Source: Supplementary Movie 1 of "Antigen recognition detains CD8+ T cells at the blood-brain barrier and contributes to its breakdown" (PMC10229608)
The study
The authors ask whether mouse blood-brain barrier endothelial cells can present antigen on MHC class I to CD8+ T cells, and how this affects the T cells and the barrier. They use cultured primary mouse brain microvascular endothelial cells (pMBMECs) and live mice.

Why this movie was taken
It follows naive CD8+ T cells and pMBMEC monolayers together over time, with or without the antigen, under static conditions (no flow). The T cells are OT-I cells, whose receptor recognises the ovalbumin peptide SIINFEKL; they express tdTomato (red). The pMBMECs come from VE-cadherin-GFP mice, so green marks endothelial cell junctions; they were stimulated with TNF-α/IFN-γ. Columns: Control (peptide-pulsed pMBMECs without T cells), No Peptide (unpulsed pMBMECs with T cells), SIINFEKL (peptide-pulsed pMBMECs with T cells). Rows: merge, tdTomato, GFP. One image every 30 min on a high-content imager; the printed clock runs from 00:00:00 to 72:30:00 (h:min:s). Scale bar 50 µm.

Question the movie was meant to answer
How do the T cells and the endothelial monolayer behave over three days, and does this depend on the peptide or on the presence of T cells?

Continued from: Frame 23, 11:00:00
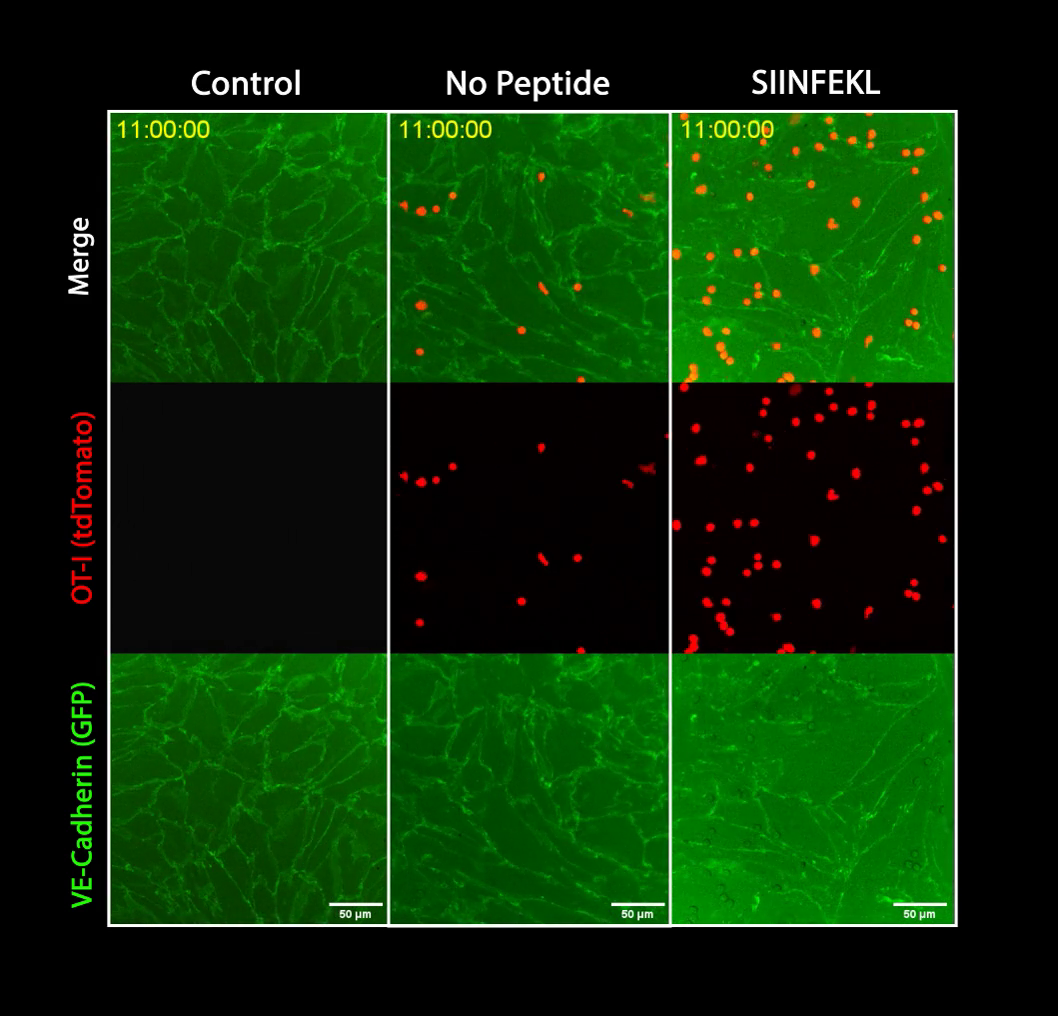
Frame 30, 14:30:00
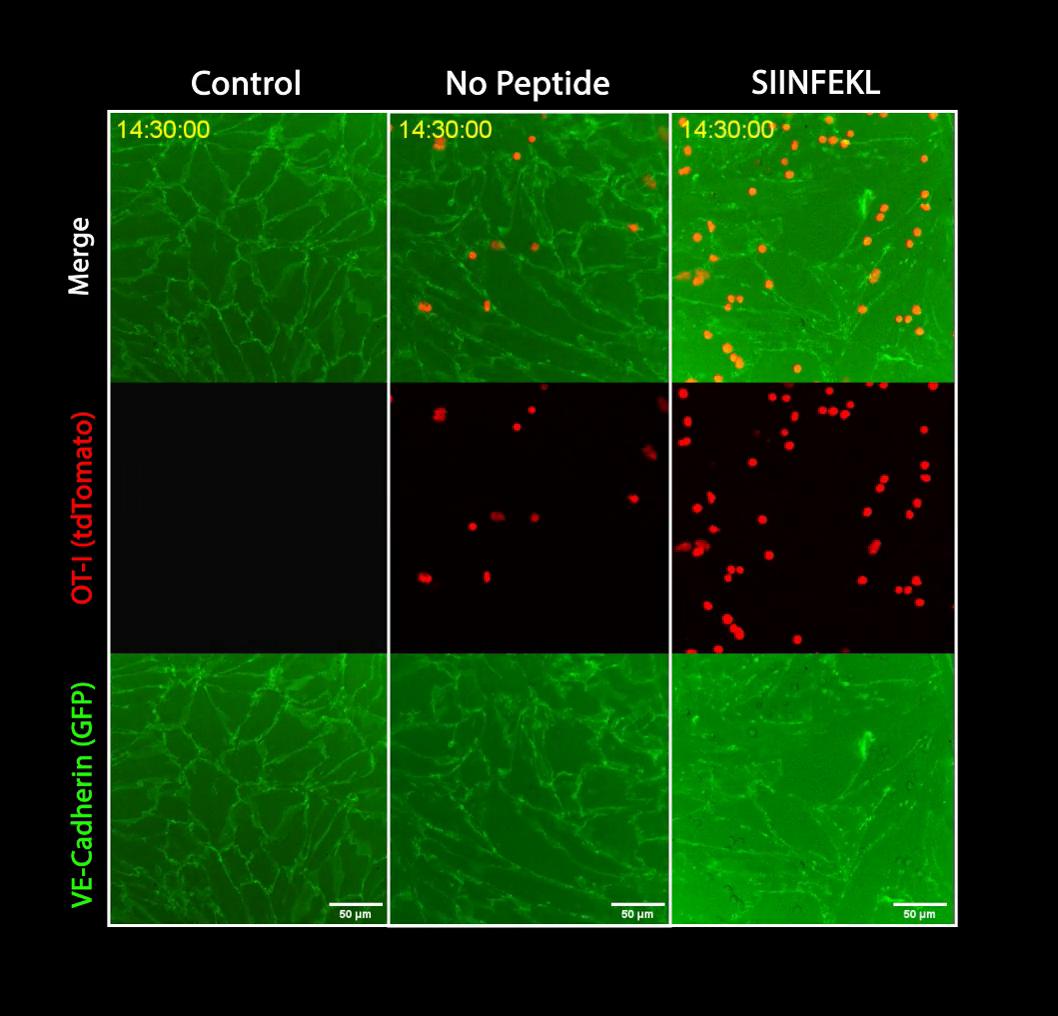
The antigen-presenting endothelium now shows its first clear local change. By 12:00 a long GFP-bright streak lies along a border in the upper right of the SIINFEKL field; by 12:30–13:00 it has gathered into a compact mass, which then narrows but persists. One endothelial cell is probably retracting, gathering its VE-cadherin-rich membrane. T-cell killing is possible but not the obvious cause: naive CD8+ T cells start without granzyme B (PMC3695958) and have had only 12 hours to arm, and just one OT-I cell lies close to the streak and the new mass, little more than their density here would give by chance. Ordinary cell turnover or a cytokine effect could do the same, and no death marker is present. Elsewhere VE-cadherin borders are still traceable, and no clear gap can be made out in this faint field. Neither other monolayer changes in this way.

Antigen still supports retention: about 45–50 T cells remain with SIINFEKL, against roughly 10–20 without peptide. The trio near the lower edge holds together and gains a fourth neighbour, while other cells keep rearranging. Broad, dim T cells also appear with peptide, but similar ones occur without it. Blast growth is still not evident.

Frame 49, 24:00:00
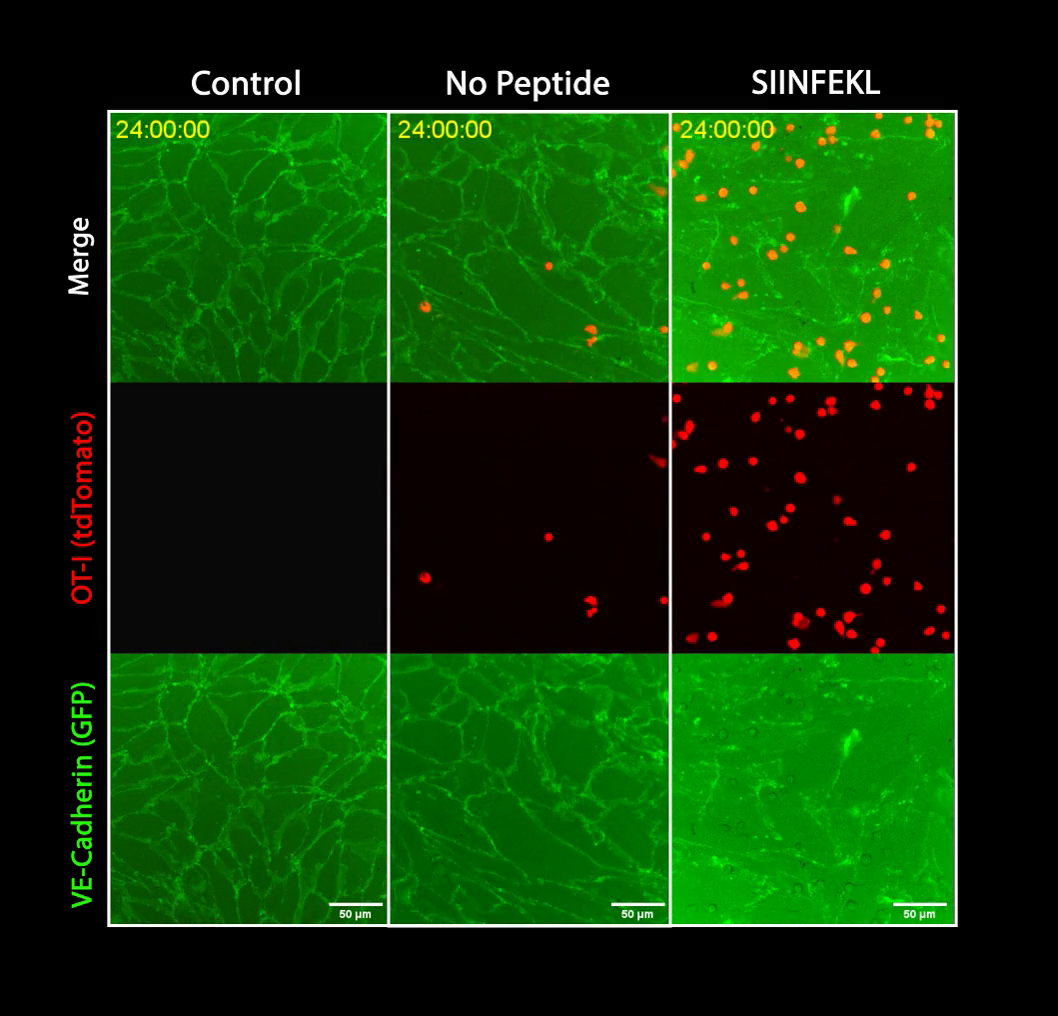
Some antigen-exposed OT-I cells now look as though they are entering early activation. The average cell has changed little since the first hours, at about 9 µm, but from 19:00 to 24:00 a larger minority appears: roughly a tenth are now more than 11 µm across, against 2–3% earlier. This fits the growth that follows sustained receptor signalling, although no activation marker is shown and shape or focus could contribute. About 50 remain, so there is no net expansion yet. Retention no longer means fixed position: the group near the lower edge disperses, and only a handful of cells keep their place for the whole interval.

Without peptide, numbers fluctuate, then fall after 19:00 to about six. One cell, in the same place since the first hours, still holds, so firm retention can occur without antigen.

The endothelium presenting peptide keeps deteriorating. A second, smaller GFP-bright mass appears at 17:00, about 65 µm from the first, is brightest at 21:30 and fades by 22:30–24:00, and the long borders near the first mass thin out by about 18:30–20:30. No T cells crowd the second mass as it forms, so contact killing is not shown. Meanwhile the Control and No Peptide junctions grow into sharper, more continuous networks, so this loss is not a general ageing of the cultures.

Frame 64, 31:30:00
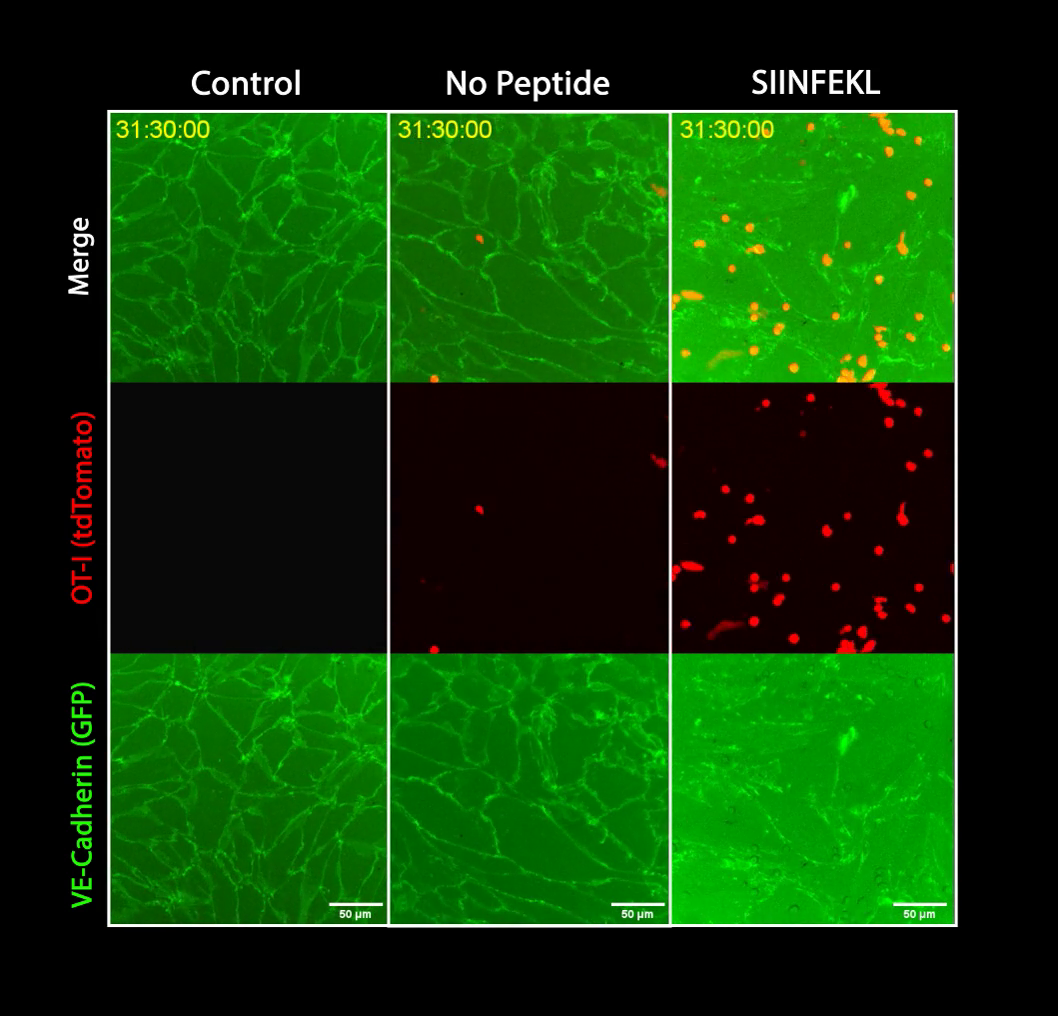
The peptide-exposed OT-I cells look further into activation: they are more varied in shape, in closer contact with one another and more mobile, with barely half staying near their place over half an hour. Compact cells now mix with stretched ones about 20–25 µm long, and broad, dim cells appear repeatedly from 24:30, some reaching 30 µm or more by 31:00. Probably these are activated cells spreading or crawling, perhaps at another depth; overlapping neighbours could mimic some. A row that forms at 26:30 loosens, but by 30:00 cells crowd at the field's lower edge, and at 31:30 they are more tightly packed. Homotypic adhesion through LFA-1 and ICAM-1 could produce this, but lasting clustering is unproven. Numbers slip to about 45, so any division is not outpacing loss.

Without peptide, the cell that had kept its place since the first hours loses its tdTomato between 26:30 and 27:30 and leaves only faint residue there, so it has probably died in place. Only two bright cells remain, plus one dim, elongated cell that keeps its place.

With SIINFEKL, VE-cadherin appears increasingly as short bright pieces, while the other networks stay continuous. This suggests junctional remodelling or early damage, though high background hides gaps. The first GFP-bright mass persists. Small bright knots also form in the Control and No Peptide monolayers by about 30:00, but within intact networks.

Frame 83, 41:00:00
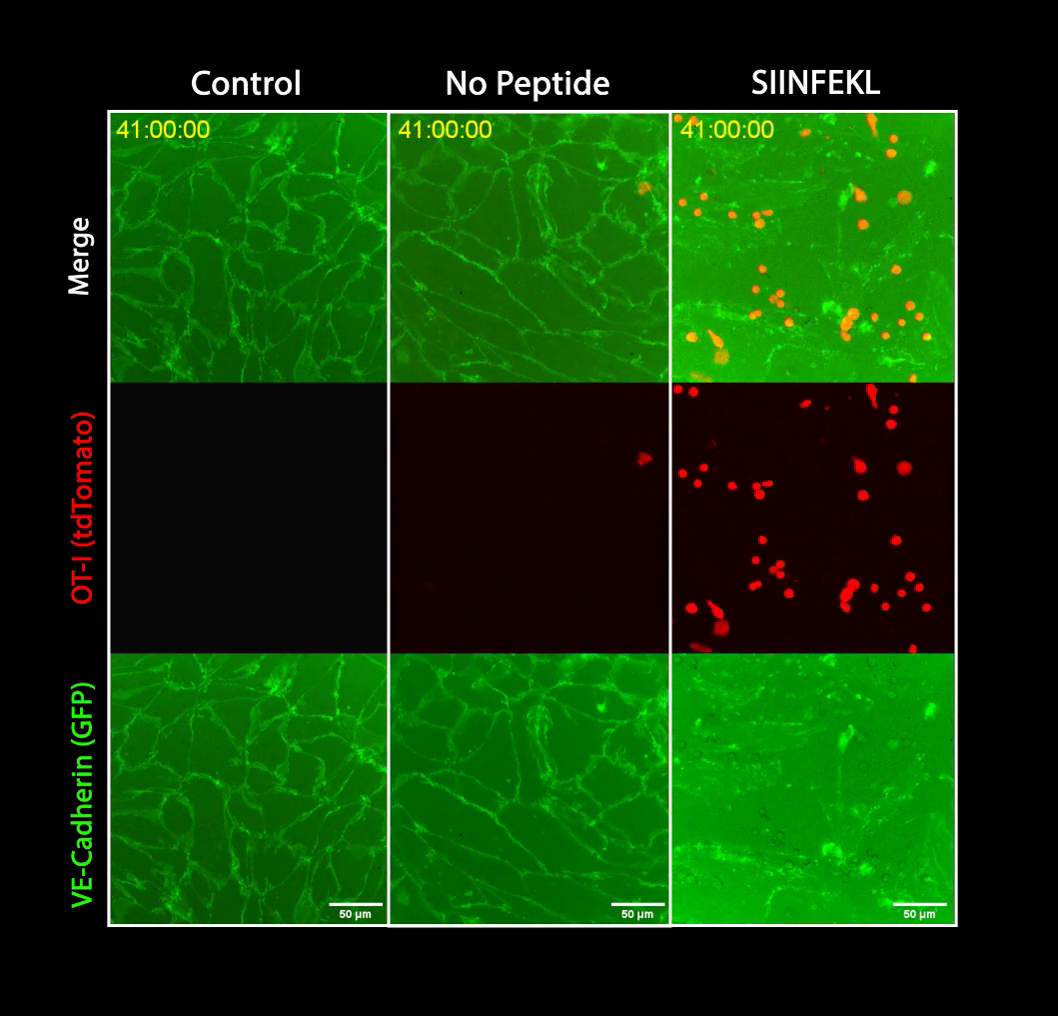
Several endothelial cells in the peptide-pulsed monolayer now fail one after another, and this time OT-I cells gather on two of them. A compact VE-cadherin-GFP mass appears in the lower middle of the field at 33:00. A second draws together toward the upper right edge between 34:30 and 36:00, with about four T cells around it at 35:00 where less than one would be expected by chance. A third appears at the lower edge at 37:00 under a tight T-cell cluster that stays on it to about 40:00, then shrinks. Antigen-directed killing is now a likely cause: the T cells have had more than a day to arm, and in this study's recording of effector OT-I cells a pulsed endothelial cell rounds into a similar mass within an hour, which is not seen with granzyme B-deficient T cells. T cells drawn to a dying cell would look alike, and there is no death marker. Remaining junctions look fragmented; both comparison networks stay continuous.

The T cells look increasingly blast-like, and others spread or elongate. One round cell swells from 11–12 to 13–14 µm in place between 37:00 and 40:00, then dims by 41:00, so it may be swelling before death or lifting off rather than growing. About 40 cells remain, with no net expansion. Without peptide, bright cells are gone by 38:00; only the dim, slowly shifting cell remains.

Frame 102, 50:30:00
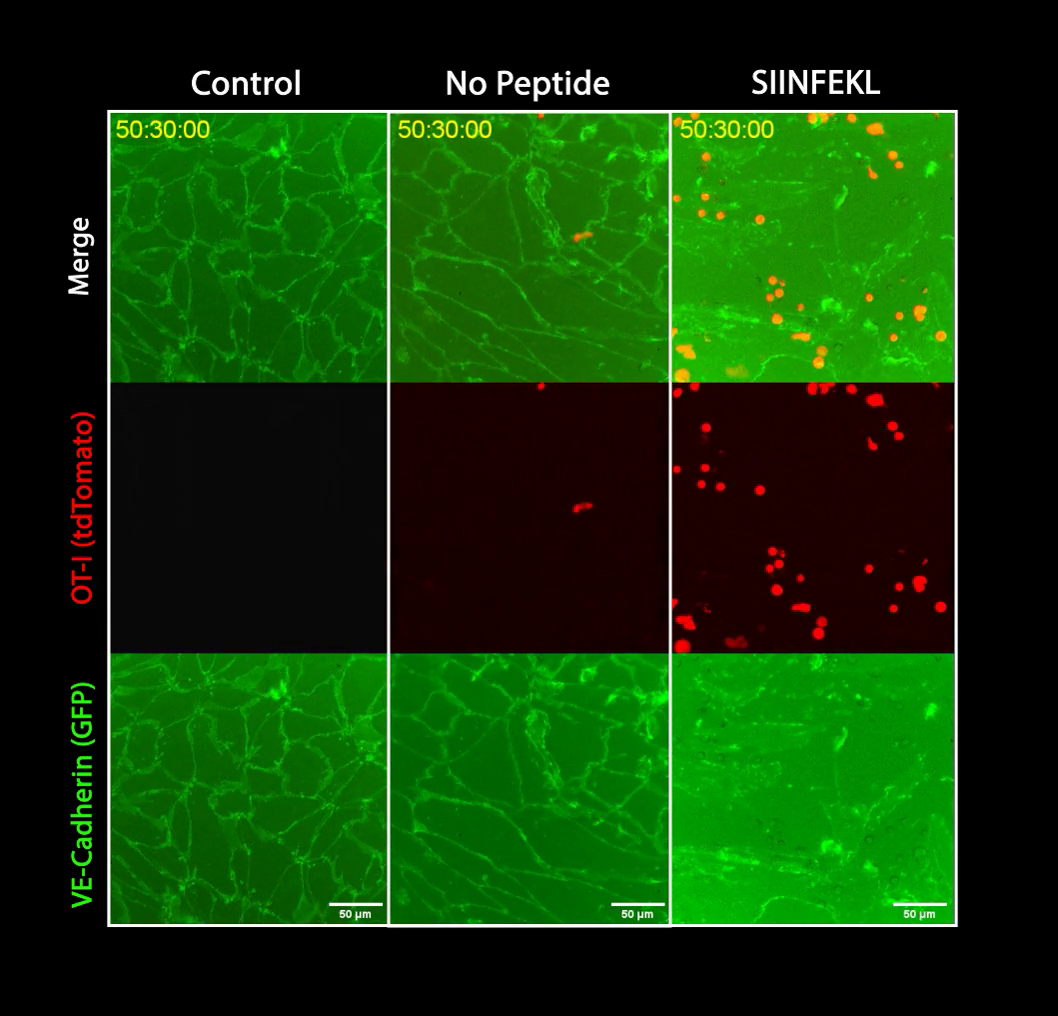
The peptide-exposed OT-I cells are settling again while some die, and they are still not visibly expanding. With SIINFEKL, about 35–40 remain, and about seven in ten now stay near their place over half an hour, more than a few hours earlier. An isolated cell holds its position for the whole interval. Several round cells near the lower edge are about 11–14 µm across, as blasts would be, among smaller ones. A large cell at 46:00 is followed by a touching pair, but both partners are as large as it was, so a neighbour arriving is more likely than division.

Death is now visible in individual T cells. The swollen round cell disappears by 41:30, and from 46:30 another fades to a thin tdTomato ring and then a crescent in place, as a cell that has lost its cytoplasm would. Further bright fragments lie near some cells at 50:30.

Endothelial damage has slowed: the earlier VE-cadherin-GFP masses persist, some smaller, without another clear wave, amid fragmented borders.

Without peptide, the dim T cell changes shape and travels about 85 µm inward between 41:00 and 46:00, then wanders back and forth, which is slow crawling. A few bright cells reappear briefly, so their loss was not complete. Junctions there become thicker and clumped locally near the upper right by 49:00–50:30, so some remodelling occurs without antigen; the Control network stays continuous.

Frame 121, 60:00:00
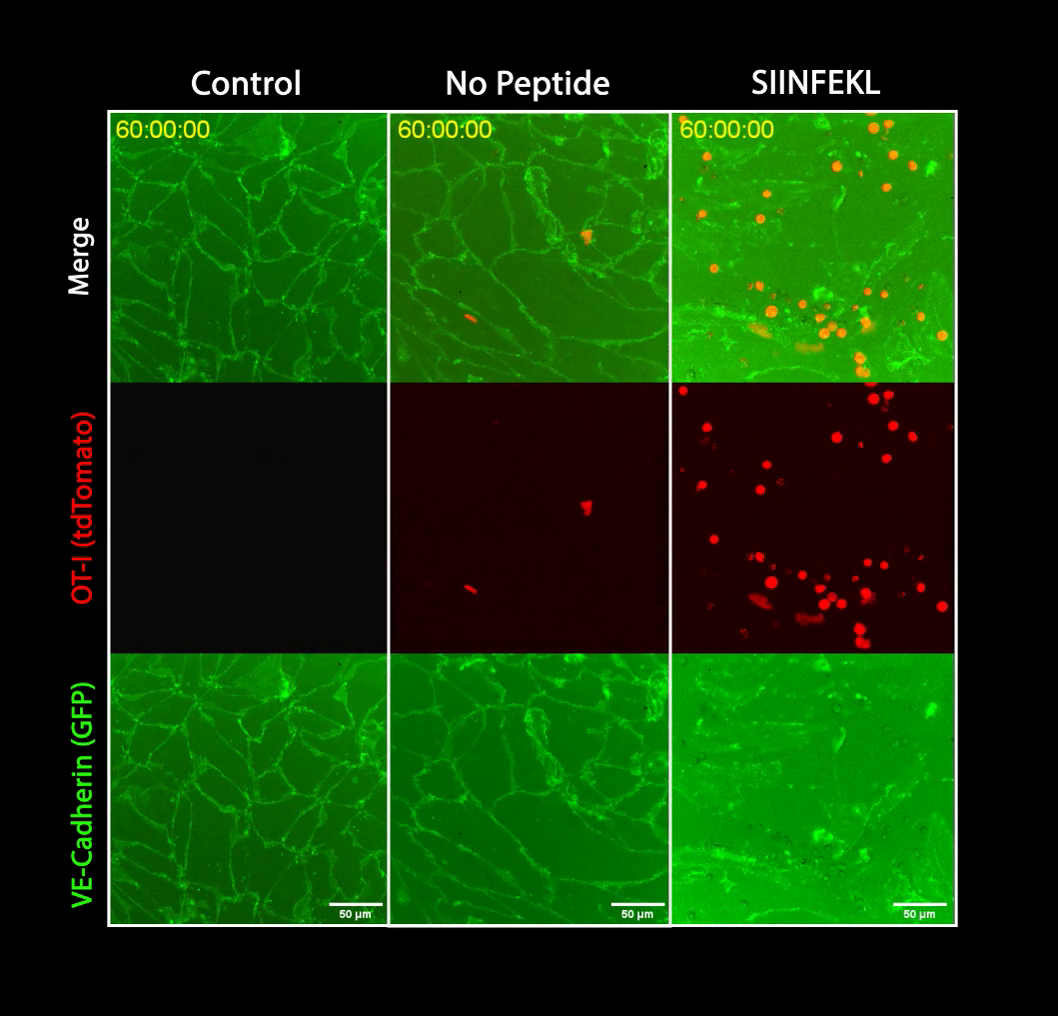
A growing share of the remaining OT-I cells is firmly attached to the peptide-bearing endothelium while others turn over. One round, blast-sized cell in the lower middle of the field, about 11–13 µm across, keeps its place for the full 9.5 hours, and at least six smaller ones do the same, whereas the lower-edge crowd is gone by 52:00. A broad, dim cell nearby only shifts and changes shape, and a second lies beside it by 60:00, consistent with T cells spreading or lying at another depth. Numbers dip below 30, then partly recover by 58:30, probably through cells arriving from outside the field, though division is possible. More tdTomato-positive fragments by 60:00 suggest that some T cells are dying.

The VE-cadherin-GFP masses persist in place among fragmented borders without a new wave, so damage is neither spreading clearly nor being repaired.

Without peptide, the dim T cell lingers and a spindle-shaped one appears. The clumped junctions there largely thin out by 57:00–60:00, apart from one compact spot present since about 30:00, which favours reversible remodelling over progressive damage. The Control network remains continuous.

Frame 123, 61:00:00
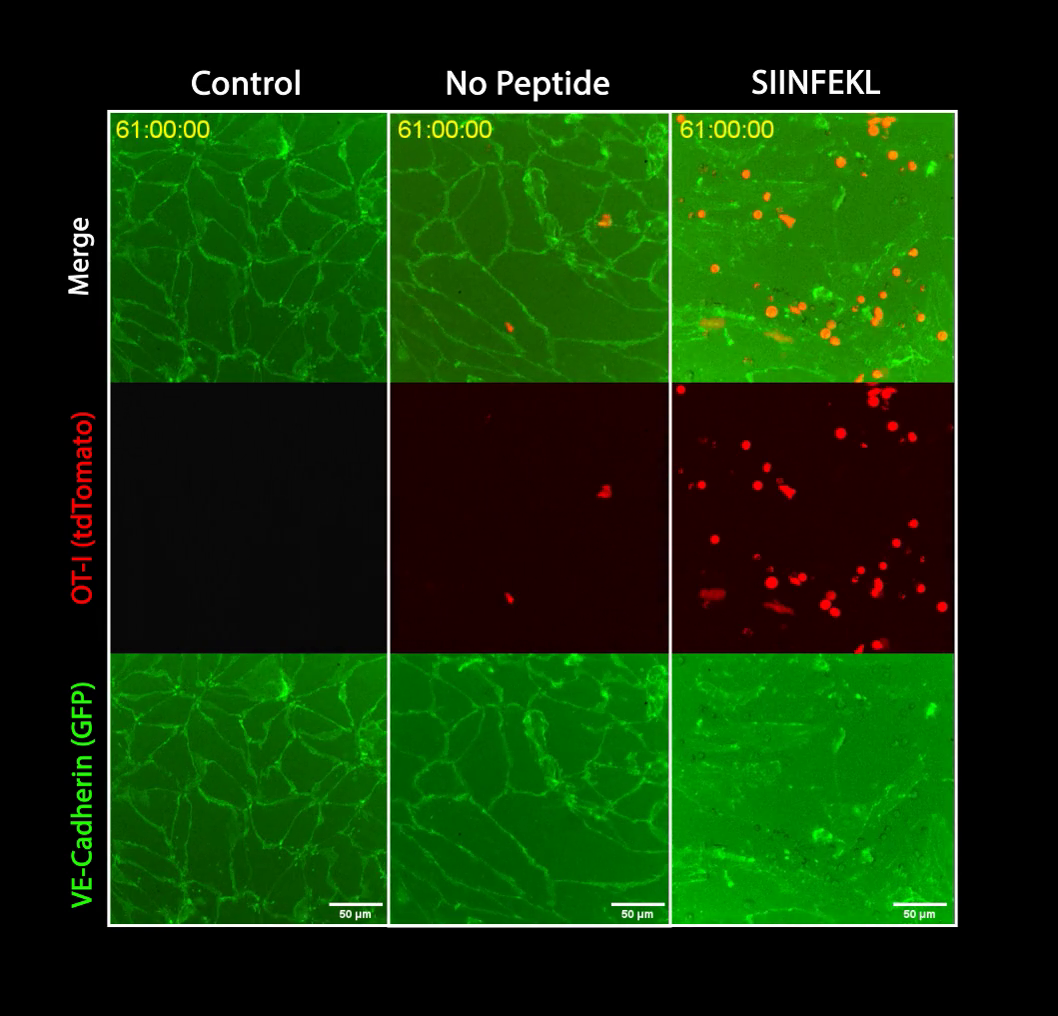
Two kinds of OT-I behaviour now coexist on the peptide-bearing endothelium: firm arrest and active movement. The blast-sized cell in the lower middle of the field and about twenty other cells, most of them round, stay within roughly a cell diameter for the whole hour, whereas stretched cells appear in the open central area, at a different place each half hour. If these are the same cell, it covered about 50 µm in 30 min, plausible for T-cell crawling. The two broad, dim cells probably shift tens of micrometres in the same direction, mostly by 60:30, while changing shape. That suggests live, motile cells rather than debris, though their depth is still unknown. Numbers stay near 30–35, with no clear division.

Without peptide, the spindle-shaped cell rounds up, then elongates again about 35 µm away, so crawling persists without antigen.

The VE-cadherin-GFP masses and fragmented borders with SIINFEKL do not change, and the other networks stay continuous; there is no new wave of endothelial damage.

